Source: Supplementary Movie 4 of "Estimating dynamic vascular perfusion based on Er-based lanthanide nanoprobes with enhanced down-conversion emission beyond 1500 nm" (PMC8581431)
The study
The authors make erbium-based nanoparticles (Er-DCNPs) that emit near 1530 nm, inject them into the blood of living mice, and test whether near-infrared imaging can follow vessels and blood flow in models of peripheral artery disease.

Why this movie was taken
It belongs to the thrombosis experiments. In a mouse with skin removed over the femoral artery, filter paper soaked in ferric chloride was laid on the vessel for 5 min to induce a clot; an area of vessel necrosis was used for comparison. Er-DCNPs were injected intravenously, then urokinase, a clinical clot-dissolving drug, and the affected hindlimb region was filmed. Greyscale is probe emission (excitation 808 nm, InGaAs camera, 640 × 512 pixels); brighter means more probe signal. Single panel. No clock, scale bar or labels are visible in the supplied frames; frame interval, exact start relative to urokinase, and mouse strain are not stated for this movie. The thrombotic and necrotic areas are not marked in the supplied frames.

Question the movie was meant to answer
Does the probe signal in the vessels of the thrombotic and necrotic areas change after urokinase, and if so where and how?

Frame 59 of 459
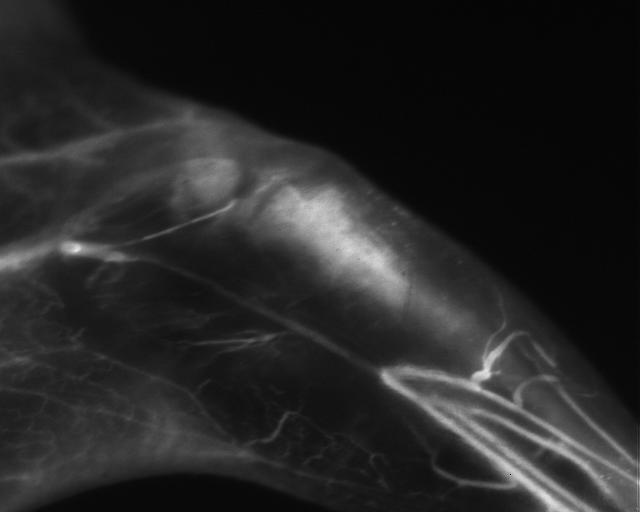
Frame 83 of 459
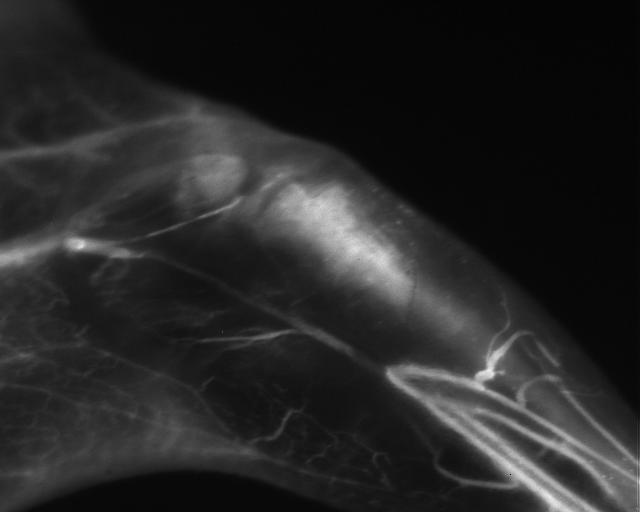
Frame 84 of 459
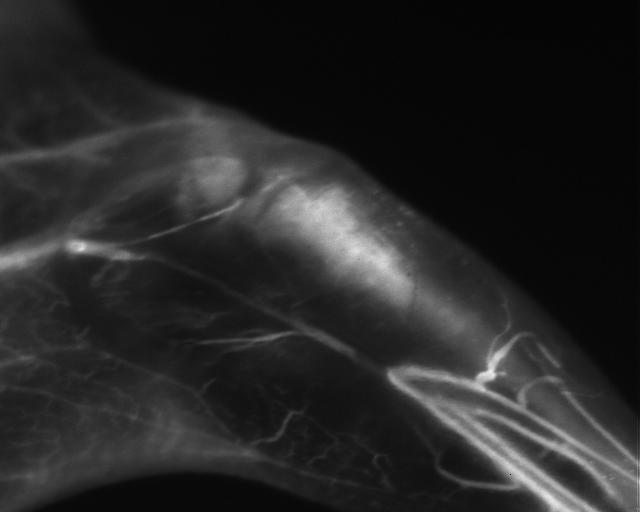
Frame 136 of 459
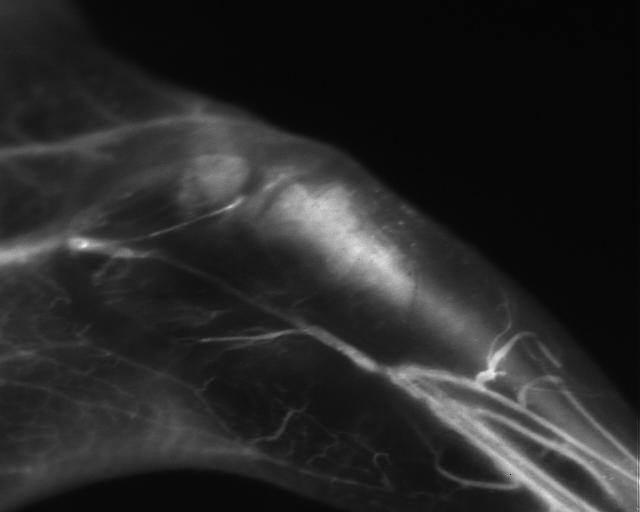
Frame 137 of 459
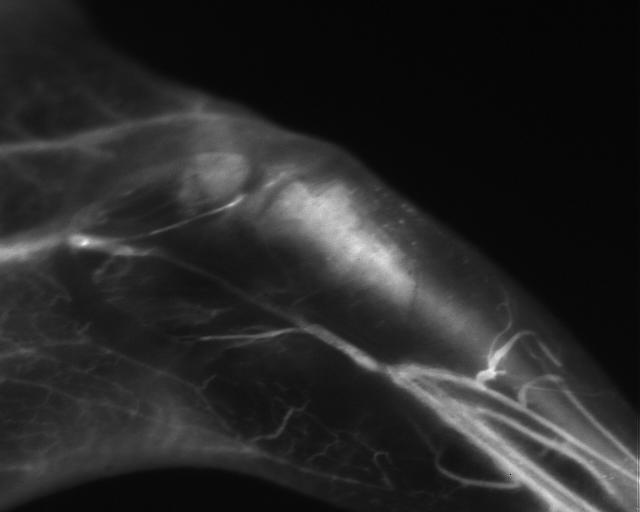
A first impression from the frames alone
Probe concentrates into a compact, lengthening plug-like spot at the suspected block. Seen: at frame 1 the stub is moderately bright. A compact spot is present by about frame 40, and by frames 315–459 it is a short, elongated bar that is among the brightest features in the limb, while the continuation stays thin and faint. It travels with the wall through every limb jolt. Circulating probe should reach a plateau, so continued local gain suggests trapping in or against clot, injured endothelium or wall leakage. If so, the probe marks thrombus by accumulation and not only by absence of flow. Persistent growth after urokinase would also argue against lysis here.

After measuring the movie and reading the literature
Bright spot forms inside injured artery's stub
In one mouse leg with a chemically injured artery, a small spot inside the artery's trunk-side end brightens to about 1.8 times the vessel feeding it, but the total signal of that vessel end changes little, and the movie cannot tell a probe-trapping clot from labelled blood gathering in a narrowing vessel.

What cannot be tested comes first. Only one movie, of one animal, has ferric chloride; there is no sham, no-urokinase control, washout or histology. The cause of the spot is therefore undecided.

The spot itself is seen. Tracked with the limb, its peak relative to the upstream vessel rises from 0.96 at frame 1 to 1.40 at frame 40, 1.68 at frame 53 and 1.84 at frame 292, while the upstream vessel stays flat. Three details need correction. It sits in the proximal-middle part of the stub, with ordinary stub beyond it. Its rise has a dip, and the fast first phase partly coincides with a limb shift. After about frame 260 it clips at 255, so later peak growth is unmeasurable and the lengthening is partly a display effect.

Does the stub gain probe? From frames 1 to 290 the spot third gains 16-31% in 9 of 9 measurement choices, but the whole stub changes only -6% to +12%. The spot narrows from 13.3 to 9.3 pixels. Compaction thus accounts for much of the peak rise, but a modest net gain is not excluded: the distal third falls in 6 of 9 choices and rises in 3. Before clipping, the spot is at most about 5% above the brightest lower-leg vessels, so a concentration above blood is not shown.

Other sites help only partly. In Movie 7, made with a clip, one fixed spot climbs to saturation while nearby trunk stays flat. That is 1 of 3 examined movies; in Movie 5 two ligated tips are bright from the start and do not grow, and Movie 6 is saturated. The refilling trunk in the main movie gains a spot of similar height, but with a large rise in total signal, so it is not the same event.

I favour labelled blood gathering in a slow, narrowing segment (about 45%). Trapping in clot or wall is about 30%: untargeted PEG-coated particles enter mouse carotid thrombi (PMC4352001). An optical change is about 20%, leakage about 5%.

The paper does not describe this spot. Figure 5B shows the stub outside both marked boxes, and the segment beyond is labelled necrotic; Figure S14 plots only the thrombosis area. For the carotid the authors read brighter-and-narrower signal as plaque shrinkage. The spot is no evidence against lysis. What remains new is one live time course of unknown cause, a modest finding.

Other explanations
(a) Probe trapped in/on thrombus or injured wall (about 30%). For: right model, fixed compact persistent spot, 16-31% local gain with flat upstream, known entrapment of untargeted particles (PMC4352001). Against: small net gain in the stub; bright compact spots also form without ferric chloride (1 growing, in Movie 7). Washout and histology cannot be run here.
(b) Optical change: fluid film thinning, focus or tilt of an exposed vessel (about 20%). For: water absorbs near 1530 nm (established knowledge); early rise partly coincides with a shift; width falls; other exposed detail brightens, e.g. a knee spot at (259,353) 139 to 217. Against: slow rise continues in still epochs; upstream, knee ball and skin end within about 7% of their start. Several of those fixed boxes jump 5-25% near frame 61, but the whole-frame mean does not, so I read this as registration error, an inference.
(c) Wall leakage (about 5%). Against: the spot narrows; thigh background rises only 27 to 34 by frame 292, though to 41 by 459.
(d) Display artefact alone: rejected before frame 260; it does explain the later plateau of the peak.
The claim against lysis is not supported: no lysis readout exists at this site, and the authors mark the segment just beyond as necrotic.

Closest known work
Nearest opened: PMC4352001 (passages). Untargeted, PEG-coated iron-oxide micelles accumulate in mouse carotid thrombi; fibrin peptides add nothing, and the authors infer mesh entrapment. Same: untargeted particles and injured artery. Different: MRI/magnetic signal, no live growth, no urokinase. Source PMC8581431 (opened): brightening with narrowing at thrombus sites read as lysis; stub not analysed. PMC9563174 (opened, passages): fibrin-targeted NIR-II particles carrying urokinase locate thrombus; differs by targeting. PMC7763938 and PMC4116643: not opened, abstracts only. What is left as new: only the live seconds-to-minutes time course of one spot in an injured stub, cause unknown.

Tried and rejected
Rotation+translation registration gave no output and was dropped; translation tracking and peak-centred profiles were used. First distal-trunk kymograph and its spot box were misplaced and not used. Fixed-position boxes mix drift with intensity: the 'spot' box rises 129 to 172 while proximal edge falls 115 to 79 and mid/distal stub 90 to 59 and 89 to 65; these falls are partly vessel drift and narrowing and are not used as proof of loss. Identical consecutive frames: none. Literature searches for the same live time course with an untargeted NIR-II probe found none in the results seen, which is not proof of absence.

